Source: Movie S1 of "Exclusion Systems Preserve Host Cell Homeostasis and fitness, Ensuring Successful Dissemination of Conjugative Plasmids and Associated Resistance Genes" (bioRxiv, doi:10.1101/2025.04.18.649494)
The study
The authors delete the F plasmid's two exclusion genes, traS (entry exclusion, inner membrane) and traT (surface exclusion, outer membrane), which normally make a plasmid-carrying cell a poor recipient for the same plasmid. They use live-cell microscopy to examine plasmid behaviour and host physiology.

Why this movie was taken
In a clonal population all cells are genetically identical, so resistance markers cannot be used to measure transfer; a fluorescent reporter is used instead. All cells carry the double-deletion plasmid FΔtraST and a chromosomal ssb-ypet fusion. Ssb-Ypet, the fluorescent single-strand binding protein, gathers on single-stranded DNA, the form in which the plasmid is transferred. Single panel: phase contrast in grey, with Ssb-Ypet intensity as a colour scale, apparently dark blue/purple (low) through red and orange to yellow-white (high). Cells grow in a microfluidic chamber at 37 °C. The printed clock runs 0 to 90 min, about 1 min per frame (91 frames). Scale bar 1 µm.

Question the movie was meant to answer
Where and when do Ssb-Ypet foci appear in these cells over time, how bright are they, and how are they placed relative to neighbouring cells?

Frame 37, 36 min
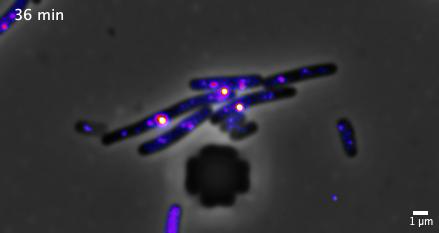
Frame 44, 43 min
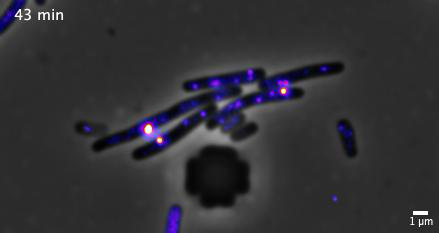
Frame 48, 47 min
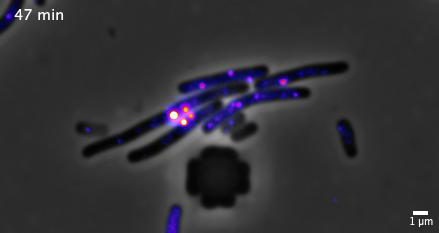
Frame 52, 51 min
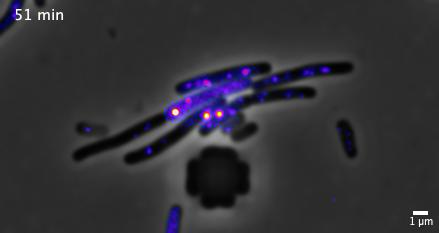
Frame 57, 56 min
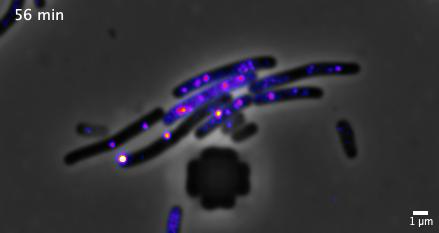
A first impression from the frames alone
Cells that divide while an intense focus holds most of their Ssb appear to make one Ssb-rich and one Ssb-poor daughter, and the poor one is repeatedly the outer daughter. Seen: at 25 min most of the upper right rod goes dark while an intense focus sits at its inner end. By 28-36 min its inner daughter has a diffuse pool again and its outer daughter is dim. At 51 min diffuse Ssb-Ypet refills only the inner half of the upper left rod, stopping sharply at a site where a gap is visible by 54-56. By 63 min the lower left outer daughter is also nearly empty. Inference: transfer foci form at the crowded inner contacts, so a septum closing during a burst traps Ssb on the inner side. Colony geometry would then bias protein inheritance and leave peripheral cells Ssb-poor, a non-genetic consequence of conjugation among sisters. Caveats: crowded inner cells gain haze from their neighbours, and the lower left outer daughter keeps one focus that may hold much of its own Ssb.

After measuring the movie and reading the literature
One dividing cell left its daughter Ssb-poor
In 1 of 7 measured divisions, a bacterium split while bright DNA-transfer-like spots held most of its visible single-strand binding protein (Ssb), and one daughter was born almost without it; the other six divisions do not show this clearly.

The claim is that a cell dividing while a focus holds its Ssb makes one rich and one poor daughter, repeatedly with the poor one outside. The decisive controls are missing: no membrane dye, inert fluorophore, non-mating strain or unclipped data. Of seven measured divisions, one shows the full sequence, and one named example contradicts it.

The clear case is the upper left rod. At frame 44 both halves dimmed while a focus was bright, and at frame 45 both recovered, so protein still moved between them. Foci then appeared just inside the future division site, and the outer half lost 86% of its signal in three frames. At frames 50-51 diffuse signal returned only to the inner half (median 8.5 to 30.4; outer zero), with a step at the site where a gap is visible by frames 54-56. The inner daughter then held about as much as the whole rod before. Sealing of the septum at about 47-50 min with the protein on one side is the best explanation, but the sealing is inferred.

Bleaching (about 4% per frame), haze (internal gaps far dimmer than the inner daughter) and position (the outer half was filled minutes earlier) do not explain this event. Foci are clipped, so conservation is approximate.

Other divisions weaken the generalisation. The upper right halves were equal at frame 29, just before the gap; its outer daughter was then two- to fourfold dimmer. The lower left outer half drained, later held most of the signal, and near separation had a comparable total in its own focus. The division near frame 69 left a poor outer daughter, but that half was already poorer 20 min earlier, and haze is higher late. The lower right outer daughter was about twofold poorer, with no burst examined. Two early divisions were within about 2.3-fold. Outer totals were lower in 4 of 5 classifiable divisions, which crowding or position could give.

The dim upper left daughter stayed near zero to frame 90 while lengthening from about 107 to 152 px by frame 75. Whether it lacks functional Ssb is untested.

The other movies carry no Ssb reporter. The paper uses the movie for foci and transfer, proposes Ssb hijacking, and discusses asymmetric division only for DNA content; Figure 1A shows dark cells but no division. The nearest opened paper, PMC9849209, already shows that incoming DNA recruits most Ssb with unchanged total. What remains new is one example of that pool being kept by one daughter at division. I did not find it in print.

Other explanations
1. Haze from crowded neighbours. FOR: internal gaps read B-G about 40 at frames 72-88, so late comparisons are affected. AGAINST for the upper left rod: gap B-G is 6-19 at frames 48-64 versus 145-165 in its inner daughter at frames 52-54, and the adjacent top rod is dimmer (88-108). About 5% for the upper left; about 35% as a main cause of the weaker inequalities.

2. Photobleaching. FOR: a bright non-growing cell fades 19,785 to 761 over the movie, so bleaching may prolong dimness. AGAINST for the event: about 4% per frame in that cell early on, versus an 86% fall in three frames. Below 5% for the event.

3. Peripheral position. FOR: other outer cells are dim without clear trapping, including the frame-69 outer half 20 min before division. AGAINST for the upper left: the same outer half had median about 10-25 at frames 38-46 while equally peripheral. About 40% for the general trend.

4. Display rescaling. AGAINST: halves differ within one frame, and background stays 0. Below 3%.

5. Local loss or degradation of Ssb in the outer half. Rough conservation of total disfavours it; clipping prevents exclusion. About 7%.

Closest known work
NEAREST, opened: PMC9849209 (Couturier 2023, same reporter). Same: incoming F ssDNA recruits most Ssb-Ypet, replicative foci halve, total is unchanged; transfer can occur at any cell-cycle stage. Left as new: one example in which the recruited pool appears to be kept by one daughter at division. I did not see this in the passages read.

Opened: PMC12802146: clusters of misfolded protein are inherited unequally by E. coli daughters. Differs: stable aggregates, not a reversible store of a DNA-binding protein.

Opened by keyword: PMC8406263: F-encoded T4SS moves proteins, including plasmid SSB (abstract); nothing on daughters' Ssb.

Opened by keyword: PMC13717191: lethal zygosis; no match for Ssb or daughter.

Not opened, abstract only: PMC5345879, chromosome partition in asymmetric E. coli divisions; PMC7873278, synthetic asymmetric division using PopZ.

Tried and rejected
Rejected: the lower left rod as a trapping case. Rejected as causes of the upper left event: display gain, bleaching, haze. Not established: that the dim daughter fails to divide or filaments; its inner end is hidden after about frame 75. Not done: top-left division, burst/no-burst comparison, inert-marker or non-mating control. Isolated reference cells do not grow, so they are bleaching references only.

